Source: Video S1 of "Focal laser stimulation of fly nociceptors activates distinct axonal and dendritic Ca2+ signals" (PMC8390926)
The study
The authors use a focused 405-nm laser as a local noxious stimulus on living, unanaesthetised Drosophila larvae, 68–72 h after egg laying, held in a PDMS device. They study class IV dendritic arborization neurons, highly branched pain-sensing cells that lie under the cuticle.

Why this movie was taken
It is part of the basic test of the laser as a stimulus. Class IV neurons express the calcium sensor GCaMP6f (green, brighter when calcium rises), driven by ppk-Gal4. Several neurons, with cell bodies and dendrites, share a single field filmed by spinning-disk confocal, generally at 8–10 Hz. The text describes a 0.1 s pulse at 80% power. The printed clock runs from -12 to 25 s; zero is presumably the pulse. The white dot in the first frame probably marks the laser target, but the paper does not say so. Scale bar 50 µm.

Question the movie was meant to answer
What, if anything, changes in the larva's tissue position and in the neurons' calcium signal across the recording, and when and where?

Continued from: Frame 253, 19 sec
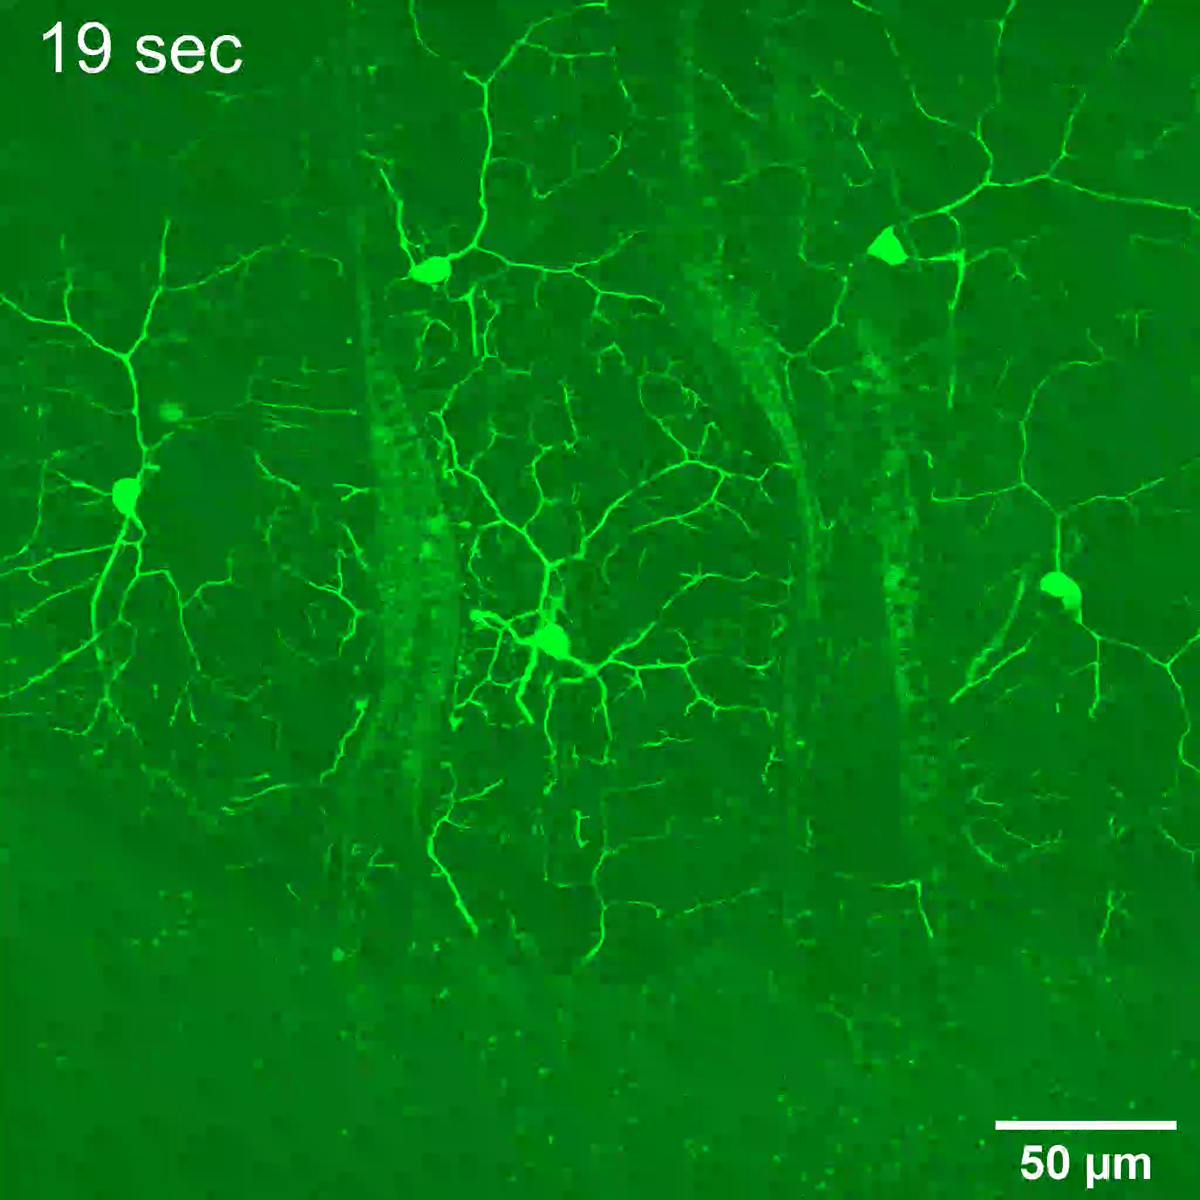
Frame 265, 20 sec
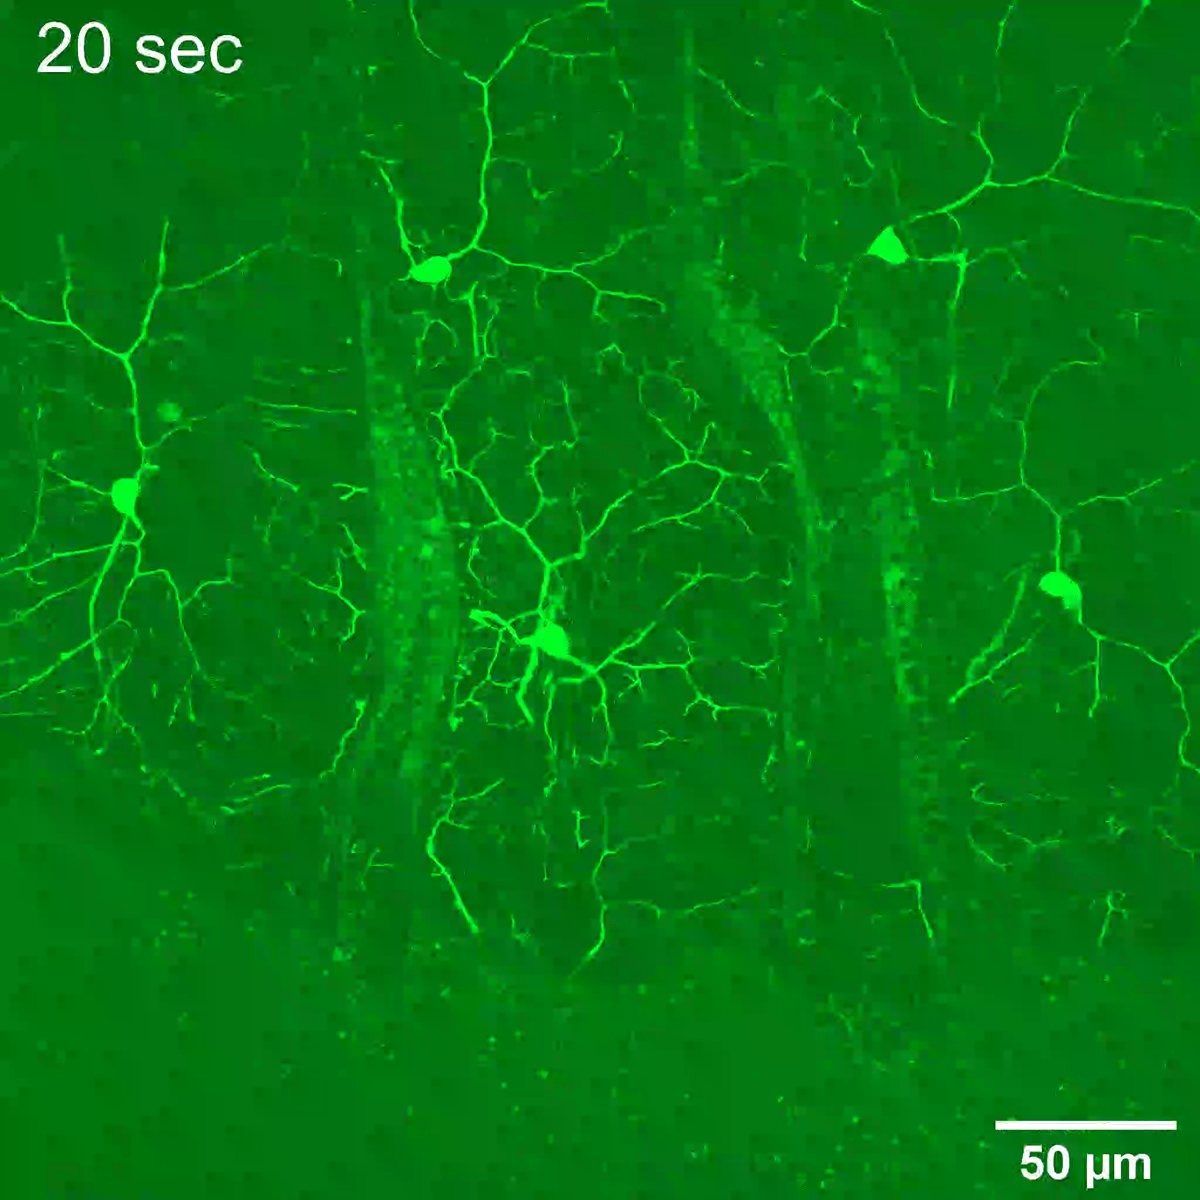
The larva's body wall is now essentially at rest. The neuron in the adjoining column shifts by no more than about 0.3 µm, within measurement error, and the other somata, the main dendritic forks and the fold beside the central neuron all hold still. The slow phase from the last interval has therefore continued into a pause. Earlier pauses were followed by more slip, so this one need not be the endpoint. The lasting fold shows that the skin is still held short, probably by residual muscle tone or friction with the device. No second contraction starts.

The central dendrites still outshine their neighbours' about 20 seconds after the pulse, so GCaMP6f suggests calcium remains raised. With the tissue still, their border-side branches dim to about half their 5 s brightness while most neighbours change little, so the slow calcium fall probably continues. Fine branches reappear in several arbors together as compression clears, supporting my view that their earlier softening was neither branch loss nor calcium clearance. For the same reason, their return is not delayed activation of the neighbours.

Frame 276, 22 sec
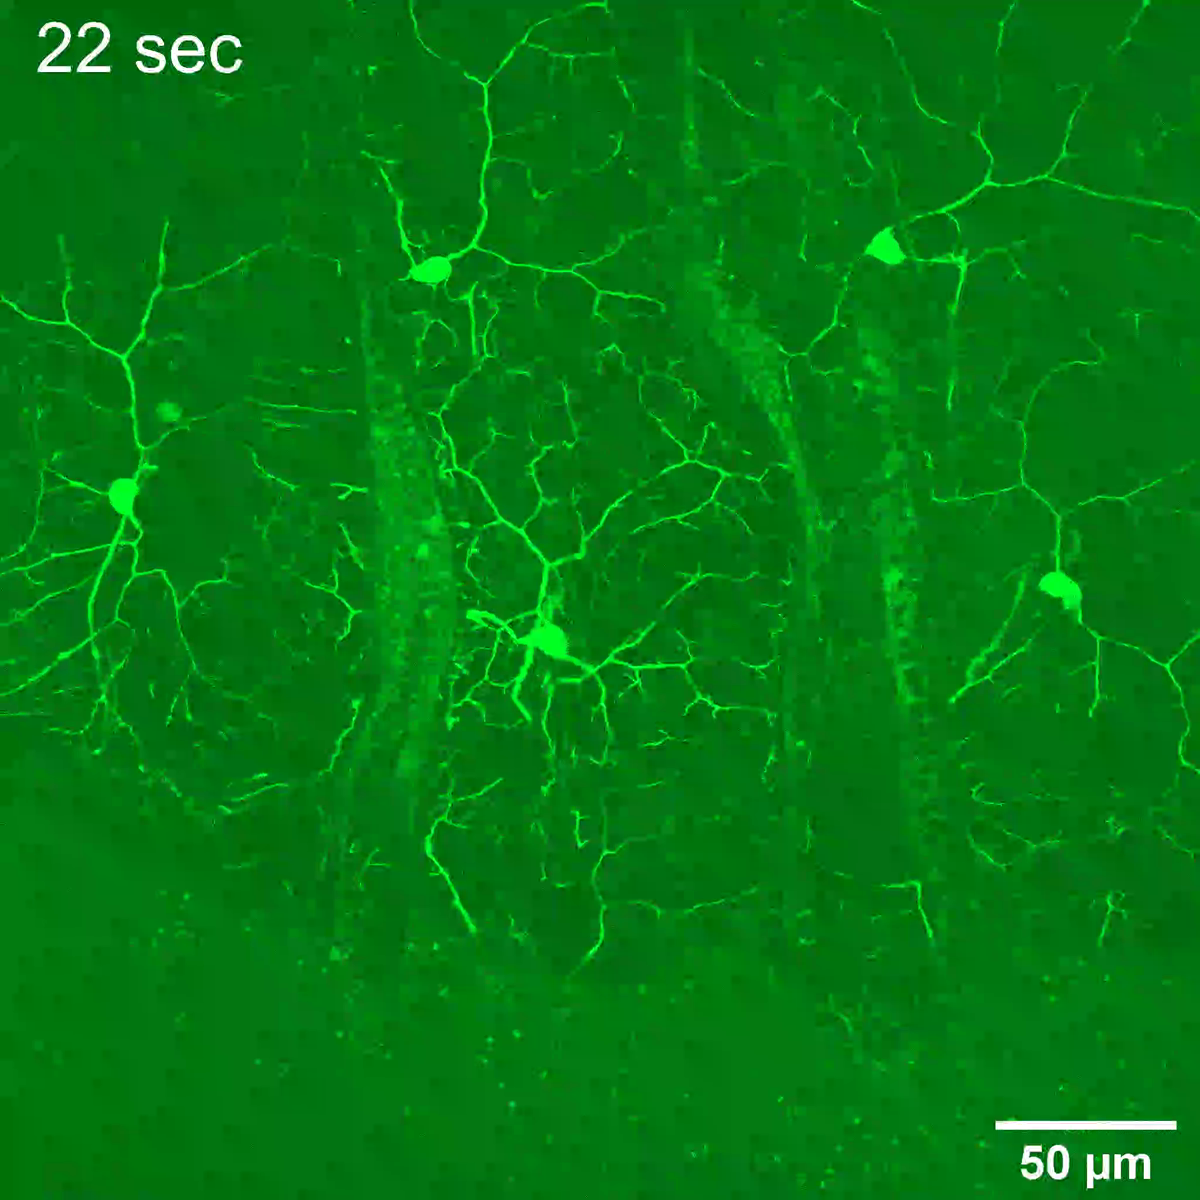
The larva's body wall resumes a slight lengthening, and this time the central neuron's cell body is drawn along. Its soma, the fold-side dendrites and the far edge of the fold shift roughly 0.8–1.1 µm toward the adjoining column, while its main branch point moves about 0.3 µm and its border-side branches hold still. The neuron in the adjoining column goes the same way by about 0.5 µm. The pause in my last note was thus not the endpoint. Almost all of this comes in the last three or so frames, under half a second, so it is a small local step rather than steady creep. It may be slip reaching skin closer to the target, through release of friction or a small loss of muscle tone, though a slight change of focus or tilt could mimic displacements this small. Nothing else shortens, so there is no sign of a second contraction, and the fold persists.

The central dendrites still outshine their neighbours' about 22 seconds after the pulse, and their border-side branches are little changed in brightness over this interval, so calcium probably remains raised. The neighbours show no delayed rise, and the central branches show no new breaks or beading.

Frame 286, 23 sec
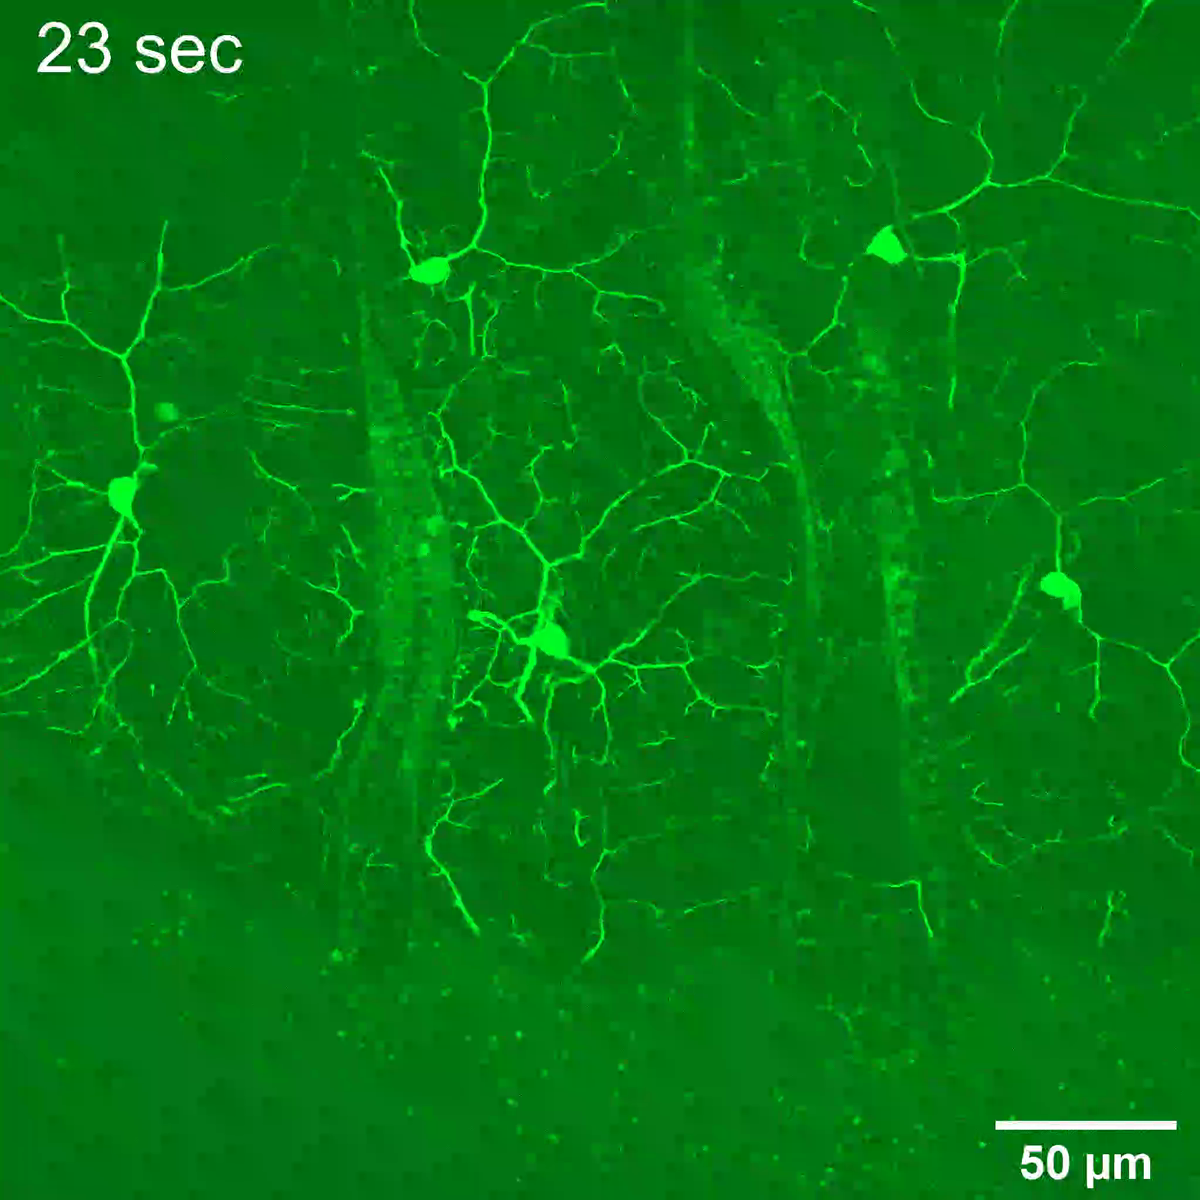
The larva's skin near the central soma springs part of the way back. The soma, the fold-side dendrites and the far edge of the fold return by roughly 0.4–0.7 µm, about half of the step they had just taken toward the adjoining column, and they do so abruptly midway through the interval. The neuron in the adjoining column and the one above shift by about 0.3 µm or less, and the central branch point holds still. A shift that partly reverses while its surroundings stay put is not simple release of friction; a tiny muscle twitch or a brief tilt or refocusing of the folded skin is as likely, and the size is near the measurement limit. The remaining fold shows that the skin is still held short, probably by residual muscle tone or friction with the device, and no second contraction on the scale of the first starts.

The central dendrites still outshine their neighbours', with no clear fall over this interval, so GCaMP6f suggests calcium remains raised about 23 seconds after the pulse. Fine branches sharpen slightly in several arbors together, as expected from compression clearing rather than from a delayed neighbour response. The main central branches remain continuous where visible, which gives no sign of progressive fragmentation.

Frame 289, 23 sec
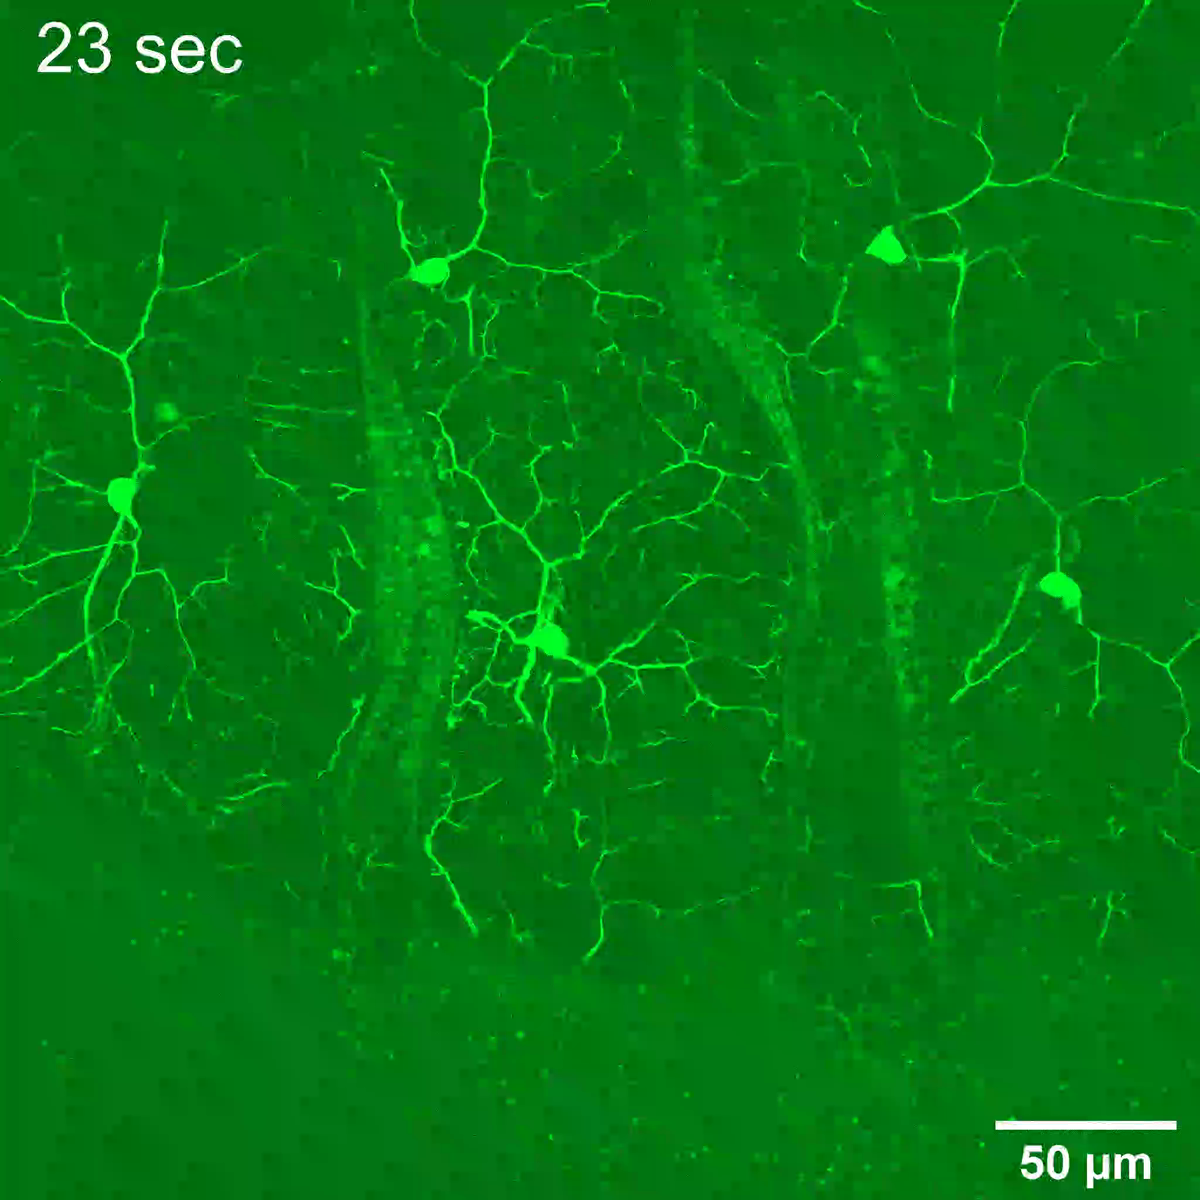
The larva's body wall and its class IV neurons did not visibly change over this fraction of a second. All five somata, the main dendritic forks and the fold beside the central neuron stay within about 0.3 µm, which is measurement error. The skin is therefore still held short, and neither renewed slip nor a second contraction is visible. So brief a pause cannot show that relaxation has ended.

Many fine twigs change abruptly in several arbors at once, as does the texture of the non-neuronal bands. This is a compression refresh, not growth, loss of branches or delayed calcium entry in the neighbours. The central dendrites still outshine their neighbours' after the refresh, so their brightness is not simply left over from compressed earlier frames. GCaMP6f suggests that calcium remains raised there, although the movie still cannot separate slow clearance from continued entry or membrane leak.

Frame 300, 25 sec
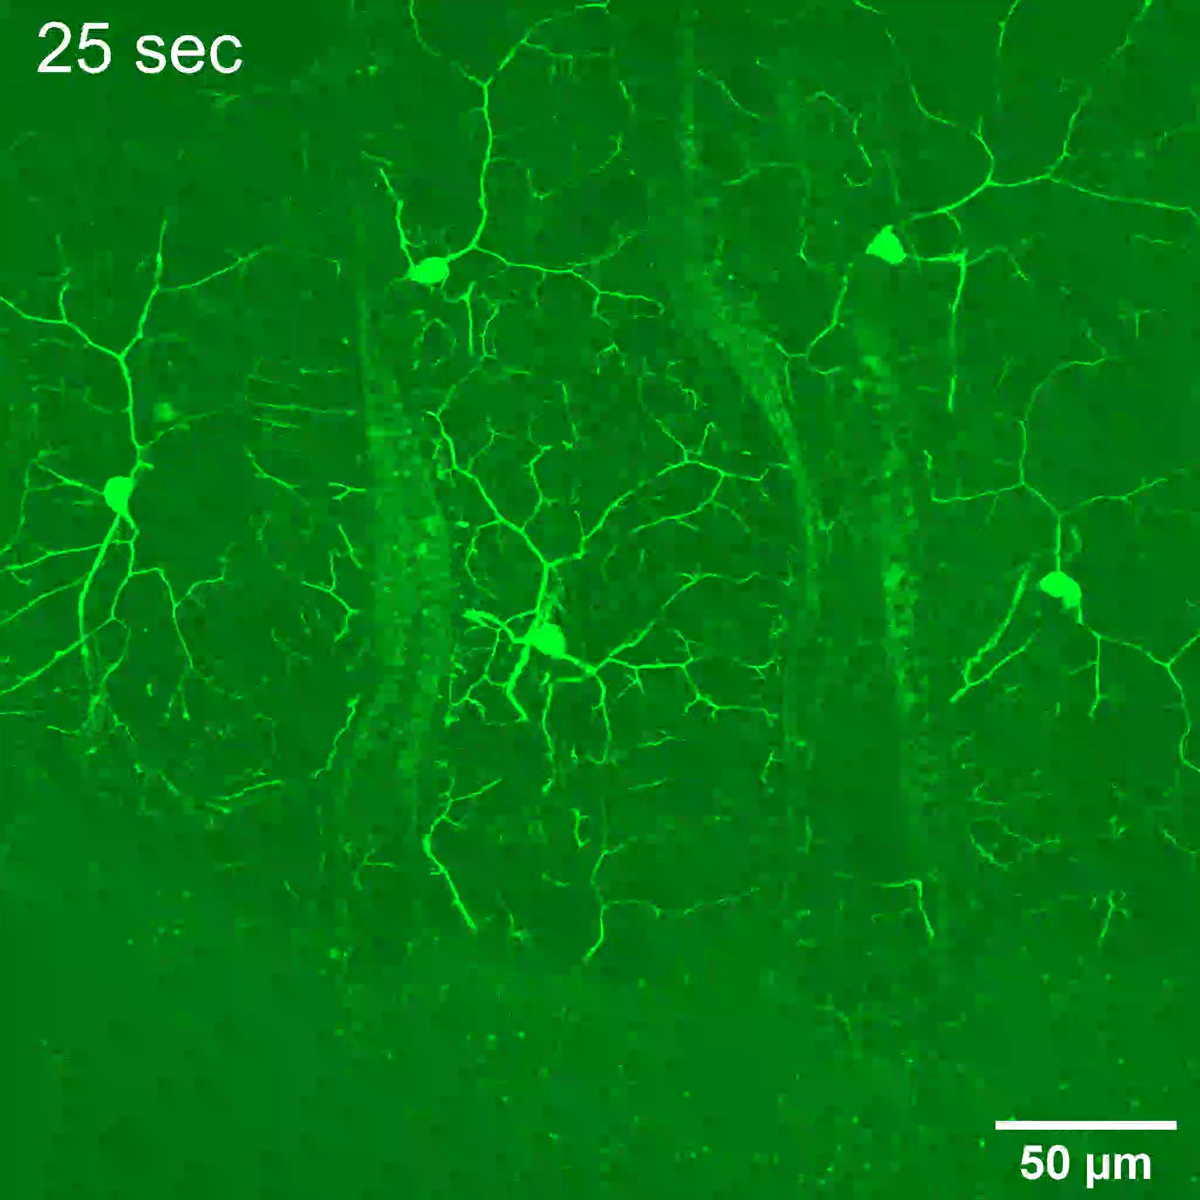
The larva's body wall is still lengthening when the recording ends, so the near-rest of the last notes was another pause. The neuron in the adjoining column and the far edge of the fold creep about 0.9 µm away from the central branch point, the fold-side central dendrites about 0.2–0.6 µm and the central soma about 1 µm, roughly half of it in one small step. That branch point, the border-side branches and the neurons past the nearer border hold still. The stretch therefore falls within the fold side of the central arbor, close to its soma. Fading muscle tone or cuticle recoil against friction remain the likely causes, and no second contraction appears.

The central dendrites still outshine their neighbours' and remain several times brighter than the same branches before the pulse, so GCaMP6f suggests calcium is still raised at 25 seconds, through slow clearance, continued entry or membrane injury. Their brightness is level over this last interval. The neighbours show no delayed rise. The movie ends before either posture or calcium has visibly recovered in full.

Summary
Class IV neurons tile the larval skin and turn local harm into calcium signals and spikes, which central circuits convert into escape. From -12 to -1 s the larva was still and no neuron visibly responded. A one-frame flash within clock 0 marks the laser pulse. By the next frame, about 0.12 s later, the central neuron's dendrites, about 15 µm from the target, had brightened about 1.5–2-fold while nothing had moved; the neighbours did not brighten. Electrical spread and voltage-gated entry probably carried the signal through its arbor. The first few micrometres of movement came two frames after that. Muscle shortening, probably an escape response, then cut the spacing between the adjoining column and the neurons past the nearer border from about 289 to 232 µm at its peak near 1 s. Partial rebound by 5 s gave way to stop-and-go creep, and spacing reached only about 262 µm by 25 s, roughly half recovered. Calcium fell fastest over the first seconds, then slowly: the central branches on the border side lost about half of their 5 s brightness by about 22 s and then levelled off, still well above their resting level.

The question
The movie answers most of it. Position: tissue holds until after the pulse, starts moving about 0.3–0.4 s after it, is most shortened near 1 s, and recovers incompletely from 5 to 25 s. Calcium: the central neuron brightens within about 0.12 s of the pulse, before any movement, while neighbours show no sustained rise of comparable size. Brief neighbour responses could be hidden by smear around 1 s. The size and exact decay of the calcium signal are less certain, because saturation, compression and refocusing distort brightness, and some neighbouring branches also dimmed by up to about a third. Calcium first, movement second fits a neural response, but order alone cannot exclude a delayed direct laser effect. In two companion recordings, with pulses on and off an arbor, the flash was not followed by visible displacement, and only the one on the arbor was followed by a large calcium rise, delayed by several frames. Direct displacement is therefore not inevitable, though the preparation or laser setting may differ.

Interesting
1. Neighbouring neurons were dragged and compressed without a visible sustained calcium rise. Class IV cells may ignore self-generated deformation, or motion may have hidden brief responses. Moderate confidence. Test with a calcium-insensitive red reference, volumetric tracking and imposed stretch.

2. The skin stayed shortened mainly on the fold side: the central branch point ended about 119 µm from the adjoining neuron, against 140 µm at rest, while on the border side it lost only about 6 of 149 µm. The neurons past the border ended about 15–17 µm from their starting positions. This could be lasting muscle tone, or friction holding a new posture. High confidence in the shortening, low in the cause. Test by imaging muscle calcium, silencing motor neurons and varying device friction.

3. One central dendrite, which reached toward the adjoining column before the pulse, ends near the fold in a thick, bright tip from about 1 s onward. Bright branches beyond the fold dim along with the central arbor, so they probably belong to it and the dendrite may simply dive under the folded skin. An injured branch sealing or retracting is possible. Elsewhere in the arbor, dendrites interrupted at the crease beside the soma became continuous again as the skin opened, so those were folded rather than cut. Low confidence for the thick tip; folding is likelier. Test with z-stacks, a membrane marker and imaging over hours, across laser doses.

